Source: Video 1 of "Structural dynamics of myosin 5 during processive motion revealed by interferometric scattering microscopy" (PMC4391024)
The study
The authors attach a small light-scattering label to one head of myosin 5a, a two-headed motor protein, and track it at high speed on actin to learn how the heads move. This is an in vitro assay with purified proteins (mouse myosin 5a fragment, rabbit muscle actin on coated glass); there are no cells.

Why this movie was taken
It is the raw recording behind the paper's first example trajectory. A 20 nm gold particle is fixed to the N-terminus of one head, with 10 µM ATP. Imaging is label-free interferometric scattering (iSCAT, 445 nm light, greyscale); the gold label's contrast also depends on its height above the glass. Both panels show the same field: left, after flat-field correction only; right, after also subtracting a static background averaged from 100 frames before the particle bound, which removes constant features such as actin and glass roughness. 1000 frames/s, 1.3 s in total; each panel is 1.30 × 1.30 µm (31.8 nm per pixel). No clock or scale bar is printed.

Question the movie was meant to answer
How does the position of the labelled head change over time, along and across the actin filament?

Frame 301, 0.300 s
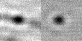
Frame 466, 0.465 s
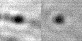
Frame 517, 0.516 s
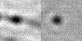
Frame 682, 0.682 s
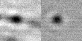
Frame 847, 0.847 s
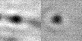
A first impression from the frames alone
The head reaches the next site's distance at once but lands only about 24 ms later. Seen: within 3 ms of release the gold is about 68 nm ahead, close to the final 72 nm, but about 19 nm off the line. It then moves back and forth between about 25 and 70 nm ahead and settles on the line only at 0.540 s. Inference: reaching the right distance along actin does not limit landing. Sideways or azimuthal alignment, or becoming able to bind strongly, may do so. ATP hydrolysis is expected to be fast in this motor, so it is a less likely cause of the whole delay.

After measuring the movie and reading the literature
Motor foot nears its foothold repeatedly before gripping
In one step of this motor, the free foot reaches the distance of its next foothold within a few milliseconds but swings back and forth for about 24 milliseconds before gripping, as the authors already plotted and described for this very recording.

First, what cannot be tested. The cause of the delay needs phosphate, a slow-hydrolysis mutant, or many landings sorted by sideways offset. This movie has one molecule and one completed step with sampled early visits, so no mechanism is proved here.

What happens. Myosin 5a frees its rear head and plants it about 72 nm ahead. In the second step the head is in place at frame 514 and 69 nm forward at 517, 4 nm short of its final place along actin and about 13 nm to the side. It falls back, comes forward again at 532, drops to 26 nm at 535 and settles by 541-544. Bound scatter is a few nanometres, and both panels and two trackers agree. The observation is real. Such visits are sampled in 2 of 4 detached phases; steps 1 and 3 show none at 3 ms sampling, though the paper's full-rate Fig. 1D shows one in step 3. Video 2 is too slow to help.

Is it new? No. Fig. 1C is this event at full rate, with about four trips to or near the next site's distance. The text says the head 'repeatedly moved back and forth' and, failing to bind strongly on first passage, swings 'until tight binding can occur'. Fig. 1-S3 shows a detached leading head doing the same. One discrepancy: Fig. 1C's time axis seems compressed about two-fold against the movie.

What it means. That first arrival at the distance does not limit landing fits the paper's numbers: first passage near 0.1 ms, positional memory 0.3 ms, detached lifetime 17.5 ms independent of ATP. The authors link the lifetime to the weak-to-strong binding transition, one of the reader's two candidates. Hydrolysis at 750 per second is too fast for the whole delay.

The other candidate, alignment, stays open. None of the 5 sampled visits within 10 nm along actin is within 10 nm sideways of the target, so they show distance, not contact. But near and far detached frames have similar sideways offsets (p=0.35), the dimming of near frames is absent in step 2 and marginal in the last step, and the authors' 486-step map peaks close to the site. I do not claim it.

Nearest other work is the 2020 polymer model. What remains is a visit-by-visit landing count, which I did not find in the papers opened.

Verdict: real, correctly seen, already plotted and explained in the source; mechanism only partly supported.

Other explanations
1. Sideways, azimuthal or height alignment limits landing (about 35% as a contributor). For: 0 of 5 near-distance frames are on the line. Against: near and far detached frames do not differ in sideways offset (22 vs 24 nm, p=0.35); the ensemble map peaks close to the site. Landing probability against offset: not testable, only step 2 has sampled visits followed by a landing.
2. Chance fluctuation of a constrained two-legged polymer, without weak binding at these visits (about 30%; can coexist with 1). For: the 2020 polymer model gives a two-peak map from a joint constraint alone. Against: that model lets any acceptable arrival after hydrolysis bind with certainty.
3. ATP hydrolysis limits the whole delay (about 10%). For: the Fig. 9 legend puts hydrolysis in this phase. Against: 750/s, about 1.3 ms.
4. Gold drag, sticking or label wobble (about 10%). Against: off-axis state also seen with a dye-sized label at 100 frames/s and lifetimes similar to other labels. That control is too slow to show individual visits.
5. Localisation outlier or splice (under 2%): two panels, two trackers and Fig. 1C agree.

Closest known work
PMC4391024 (source, opened): same molecule, same event, same inference. Left over: only a per-visit landing statistic, which this movie cannot supply.
PMC7054003 (passages opened): nearest other paper; polymer model of constrained diffusion with first passage about 0.1 ms, hydrolysis 750/s and an orientation criterion. Same two-peak map; differs in having no repeated failed visits once the head is ready and correctly oriented.
PMC3075224 (passages opened): recovery stroke orients the detached head; no repeated visits in the passages read.
PMC10990141 (passages opened): later iSCAT study of stride length; mentions the off-axis dwell.
Dunn and Spudich 2007: known only through the source, not opened.

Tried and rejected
Cannot be run: phosphate or hydrolysis-mutant test; landing probability per visit (only step 2 has sampled visits followed by a landing); full-rate tracking (every third frame decoded; Fig. 1C used instead).
Came out against or null: sideways offset near vs far, p=0.35; contrast vs position in step 2, p=0.78, and step 3, p=0.19; steps 1 and 3 have 0 sampled visits; 0 of 5 near visits on the line. The final-step count within 15 nm moves from 2 to 5 as its assumed site moves from 78 to 65 nm.
Outlier explanation rejected. Video 2: particle lost after frame 331 and two poor fits near frames 79-80 discarded. My earlier title said 'overshoots'; nothing shows overshoot, so it was dropped.

